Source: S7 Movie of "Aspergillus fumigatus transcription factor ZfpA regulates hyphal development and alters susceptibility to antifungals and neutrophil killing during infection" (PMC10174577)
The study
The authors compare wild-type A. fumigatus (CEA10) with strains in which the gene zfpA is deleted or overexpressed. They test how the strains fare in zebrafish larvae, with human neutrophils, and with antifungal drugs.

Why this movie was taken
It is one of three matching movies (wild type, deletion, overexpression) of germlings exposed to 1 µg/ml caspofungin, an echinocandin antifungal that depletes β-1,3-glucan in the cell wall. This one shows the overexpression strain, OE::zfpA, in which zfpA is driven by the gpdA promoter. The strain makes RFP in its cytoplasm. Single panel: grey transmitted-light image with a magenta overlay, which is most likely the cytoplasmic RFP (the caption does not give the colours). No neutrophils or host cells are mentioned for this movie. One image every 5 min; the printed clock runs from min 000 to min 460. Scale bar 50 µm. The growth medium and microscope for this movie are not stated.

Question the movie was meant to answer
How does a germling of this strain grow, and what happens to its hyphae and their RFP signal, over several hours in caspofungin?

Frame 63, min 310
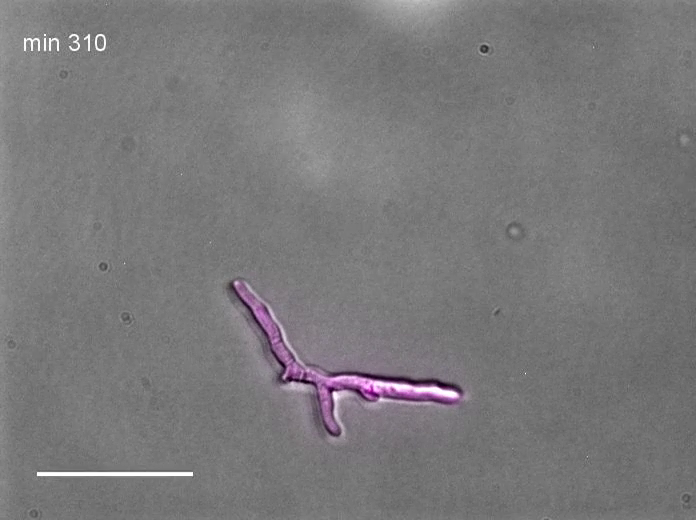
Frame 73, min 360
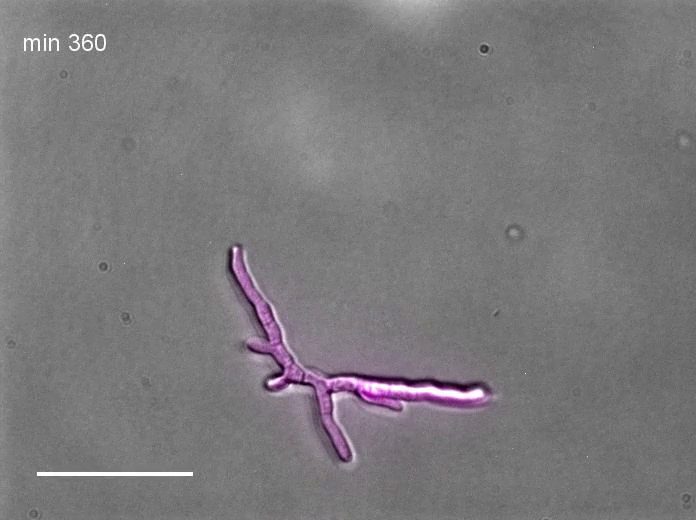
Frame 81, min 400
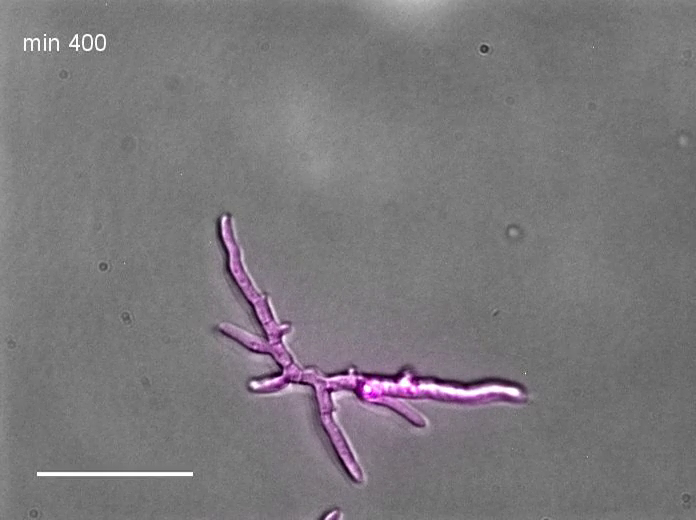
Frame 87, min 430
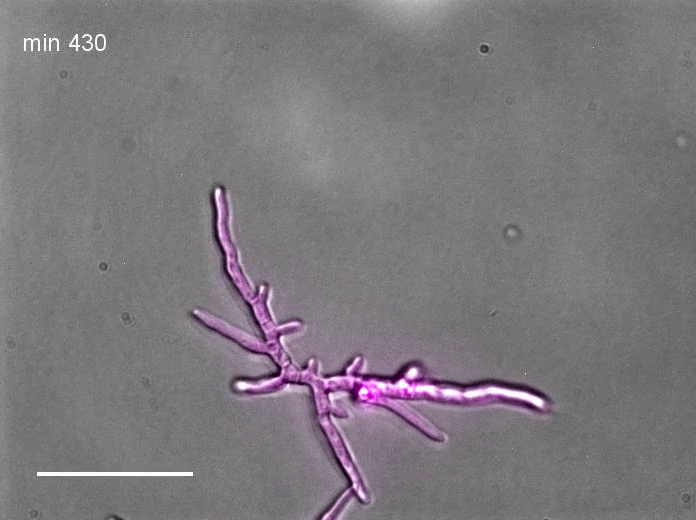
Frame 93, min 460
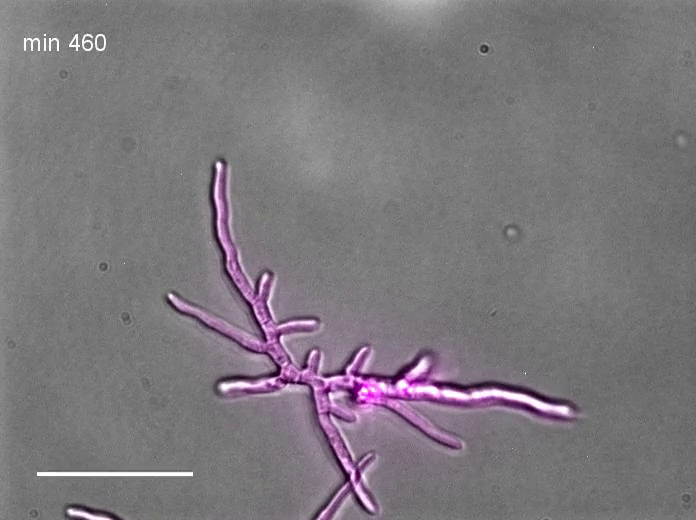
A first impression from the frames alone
A persistent RFP-rich body builds up at a septum/branch junction without bursting. Frames show a transverse line at this site from about frame 58 and a bulge there by about frame 61. The branch base already looks somewhat richer in RFP than the branch itself by about frames 64-73, earlier than the notes say. From frames 74-79 the signal rounds up, and by frame 93 it is enlarged and granular. The branch beyond it stays dim and the parent tube's RFP is not obviously falling. The nearby knob that grew out of plane is a partial internal comparison: it became a pale, blurred, refractile cap rather than a concentrated granular RFP spot. This weakens, but does not exclude, the idea that the spot is just a branch seen end-on. Inference: RFP could be accumulating in vacuoles or aggregates beside a septum, or cytoplasm could fill a swelling or an intrahyphal outgrowth at a locally weak wall. According to the notes, a similar spot in the wild-type movie burst, so this may be a wall-stress site that holds in this strain.

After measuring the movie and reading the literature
Bright spot is probably a branch seen end-on
One bright red spot that builds up at a branch point of a drug-treated fungal thread is real and had not burst when filming ended, but its graininess is a display effect and it is most simply another branch or bulge growing out of focus; only a 3D image could tell which.

When caspofungin weakens the wall of Aspergillus fumigatus, hyphae often burst and lose cytoplasmic RFP. In the one overexpression germling filmed, a spot at a branch base instead grew brighter and had not burst at the end.

The deciding test, a z-stack with wall and vacuole stains, cannot be run here. One germling and one spot support everything below.

What is seen: a transverse line at frame 58, a bulge by 60-61 that becomes a branch, and a rounded bright body on its base from frames 76-79. Signal rises from 86 to 162 display units and never falls, whereas the same measure drops 62% and 69% when spots burst in the wild-type and deletion movies.

The first reader's description goes too far. The grain mirrors the grey image (r to -0.98) where almost half the core pixels saturate, so no RFP texture can be read. The pale knob used as a contrast is clipped to white, and gained similar integrated signal (44k against 50k). That knob is visibly a branch by frames 86-93.

Light also spreads outward. In unsaturated pixels between frames 82 and 86 the core rose 1.24-fold and the ring at 12-15 px 1.66-fold. This suits an object growing out of focus. I favour a branch along the optical axis, about 60%.

Several results weaken that. The bright footprint itself widened, from 570 to 787 px, with its lower edge moving about 2 um, which a swelling would also give. The distal tube's skirt drifted too. The signal gain matches about 20-25 um of branch, close to the forward branch's growth, but would equally fit a swelling of roughly 7 um (inference). My control on a defocused deletion branch failed. Swelling therefore keeps about 27%. Whether the line is a septum, and what the RFP concentration is, remain untested.

Similar spots burst in the other two movies, 2 of 2, against 0 of 1 here. This is not evidence that the overexpression site holds: it was watched for about 85 min after rounding, while the wild-type spot lasted about 120 min before bursting.

The paper reports that these hyphae do not lyse and branch heavily, but shows no such spot in passages read or in Fig 5, Fig 7, S2 or S4. The nearest paper opened, PMC12884456, describes subapical branching and post-lytic fluorescent aggregates under caspofungin. What remains new is one unexplained bright spot; the likeliest reading is ordinary branching.

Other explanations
(1) Cytoplasm-filled wall swelling, about 27%. For: footprint widens about 2 um downward; size check allows it; deletion spot looks spherical before it bursts. Against: light spreads beyond the body; similar behaviour at the knob, which is a branch. (2) Intrahyphal outgrowth or material at a septum, about 6%. For: intrahyphal growth occurs in the WT and deletion movies. Against: there it follows lysis of a neighbouring compartment; none empties here. (3) RFP in vacuoles or aggregates, about 4%. Against: its only support, the grain, tracks clipping; but clipping hides rather than excludes texture. (4) Overlap of parent and forward branch plus display scaling alone, about 3%. It may explain the early richness (frames 58-73), but control discs rise only x1.13-1.25 later.

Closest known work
PMC12884456 (opened in passages) is nearest: cytosolic fluorescence in A. fumigatus under caspofungin, with subapical branching, intrahyphal and resuscitative growth and post-lytic apical fluorescent aggregates. Same: branching behind tips, bright fluorescent spots. Differs: its aggregates follow tip lysis; this spot is subapical with no lysis. PMC11069582 (opened in passages): tip lysis, plugged septa, new tips from septa; overexpressed ZfpA gives hyperbranched, septate, chitin-rich hyphae. PMC10174577 (source): no lysis and hyperbranching; spot not mentioned in passages read. PMC13321839 (opened in passages): OE::zfpA resists tip lysis; no such spot in passages read. PMC11774030 and PMC8376064 (abstracts only): septa protect under echinocandins. PMC5610538: not in open collection, not read. Left as new: only one unexplained bright subapical spot in one germling.

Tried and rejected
Granularity as RFP texture (tracks clipping). Knob as contrast case (clipped; similar gain). General brightening as whole cause. Hidden burst. My earlier statement that the outline hardly widens after frame 80 was wrong and is withdrawn. My skirt-to-core ratios were inflated by core saturation; the unsaturated test still shows spreading, but a growing side branch lies near the outer rings late on. Invalid or weak: first map crop (redone); contaminated profiles; defocused-branch control and off-centre deletion profile.

